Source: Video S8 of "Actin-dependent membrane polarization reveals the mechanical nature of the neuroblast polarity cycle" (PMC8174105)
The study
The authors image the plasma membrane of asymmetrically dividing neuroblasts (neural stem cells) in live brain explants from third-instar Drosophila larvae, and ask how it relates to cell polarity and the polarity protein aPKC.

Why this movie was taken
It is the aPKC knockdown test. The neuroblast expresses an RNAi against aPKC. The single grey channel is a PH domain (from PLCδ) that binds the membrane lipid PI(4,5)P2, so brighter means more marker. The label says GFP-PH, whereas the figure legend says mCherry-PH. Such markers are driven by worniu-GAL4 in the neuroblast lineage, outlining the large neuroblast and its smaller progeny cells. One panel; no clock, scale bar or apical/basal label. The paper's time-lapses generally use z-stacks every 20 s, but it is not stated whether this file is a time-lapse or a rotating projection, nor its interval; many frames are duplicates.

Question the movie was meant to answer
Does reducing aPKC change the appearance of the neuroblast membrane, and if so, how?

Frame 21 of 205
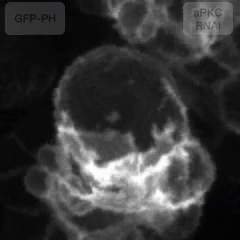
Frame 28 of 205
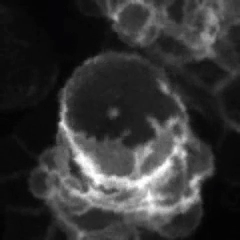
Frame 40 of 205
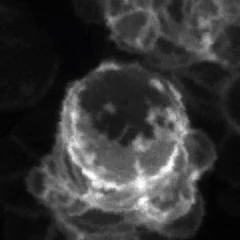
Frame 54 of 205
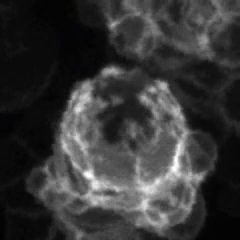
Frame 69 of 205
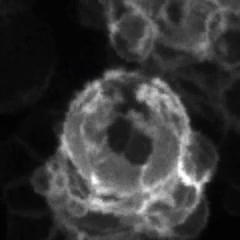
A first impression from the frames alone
The smooth sheets may be progeny cells spreading over the mitotic neuroblast rather than neuroblast folds. The sheets have one fairly uniform level, clearly above the bare face. They have sharp edges with small spikes, they advance toward the free pole as the neuroblast rounds (24-47), and sharp seams divide them into panels (52-99). The patchy polar folds look quite different. Inference: a single extra membrane layer would give this even step, so the panels could be broad lamellae of several lineage cells meeting at borders and wrapping the dividing stem cell. Progeny are expected to carry the marker because it is driven in the lineage. If so, part of the apparent membrane polarity belongs to other cells. Alternatives are flattened neuroblast folds or the far side of the cell seen in projection.

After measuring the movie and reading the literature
Daughter cells probably drape over dividing stem cell
In one filmed cell, the smooth panels over a dividing fly neural stem cell are most likely its own small daughter cells stretched across its surface, something the source paper already describes and draws.

A Drosophila neuroblast divides repeatedly, leaving small progeny packed against its basal side. In this aPKC RNAi movie, smooth grey sheets with jagged edges cover the progeny-facing half of the cell as it enters mitosis. Are they folds of the neuroblast, or other cells?

The tests that would settle this (single-cell labels, z-sections, ablation of one progeny cell) cannot be run on the files. What follows concerns one RNAi neuroblast and one division.

The sheets are real. The movie is a time-lapse of 85 distinct images. Sheet and bare face form two brightness levels separated by a narrow step and a plateau, about 3 to 4.4-fold after background subtraction. This fails the first reader's twofold prediction; it loosely suits an overlying cell with two faces, but display scaling is unknown. Sheets are more uniform than the patchy folds in all eight boxes compared. The edge rises relative to the cell, largely because the rounding cell moves down through it; in the image it stays within about 20 pixels.

At division the panels leave the face and shrink towards the basal cluster. Only one of three could be tracked through to frame 107, and the neuroblast's own basal membrane also ends up there as the newborn daughter, so this alone is not proof. The vehicle control in Video S4 helps most: beside a matching sheet, the medial section shows a flattened progeny cell with its own nucleus, present before the new daughter forms, and the step is 2.7 to 3.0. Its sheet edge did not rise, however. Three measured cells in Video S2 give 2.5 to 3.9, with sheets meeting progeny outlines. I put progeny cells at about 88%. Whether they crawl or are dragged is untested.

The source paper already reports this. Progeny contacts are said to encircle and appear to engulf part of the neuroblast, to move apically in prophase and to relax in anaphase. Figure 2B segments them, Figure 4G and the graphical abstract draw them, and Figure 4C prints a frame of this movie with the panels visible. The authors also answer the concern that other cells explain the polarity: domains far from progeny contacts move in the same way.

What remains is small: spreading is visible in one aPKC RNAi cell, which the paper covers only as 'no effect on membrane structure'. Whether its extent differs from normal cannot be told. Anyone measuring neuroblast membrane in such projections should treat smooth basal panels as probable progeny.

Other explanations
1. Neuroblast's own flattened folds or a smooth basal membrane zone, about 8%. For: neuroblast features also move basally in anaphase, and the basal membrane becomes the newborn daughter, so a panel ending in the basal cluster does not alone prove a separate cell. Against: uniform plateau unlike folds, seams, several panels present long before division, control sheet beside a pre-existing nucleated progeny cell.
2. Far side of the cell in projection, about 3%. For: S8 is labelled only MIP; the faint line in the dark window (69-93) might be this. Against: sharp step, and similar sheets in other projections.
3. Glia or unrelated neighbours, about 1%. Against: worniu-GAL4 gives little background in other cells.
4. Display artefact or duplicated frames: cannot create a sharp spatial step inside one image.

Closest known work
PMC8174105 (source, opened) is nearest: same phenomenon and same interpretation. Left as new: only that it can be seen in one aPKC RNAi cell, without quantification in print.
PMC6138640 (passages opened): last-born daughter interface orients division; no spreading sheets in passages read.
PMC8641948 (passages opened): apical cortical actomyosin flow reversing in anaphase; a possible driver, not tested here.
PMC10331462 (passages opened): SCAR/Arp2/3-dependent apical protrusions of the neuroblast; relates to folds, not sheets.
LaFoya and Prehoda 2023 seen only as a citation (34); not found in search (28), not read.

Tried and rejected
Twofold-step test came out about threefold or more. Upper-half coverage cannot separate sheets from folds. Automatic panel tracking worked through division for 1 of 3 panels. An automatic smooth-area score in S2 was highest in the lower half in 4 of 4 cells, including cell 3 where no sheet is clear by eye, so it does not discriminate and is not counted. Frame interval left unassigned. Dark window at 64-100: more simply the gap between panels and folds moving up (kymographs) than a tear; not settled.

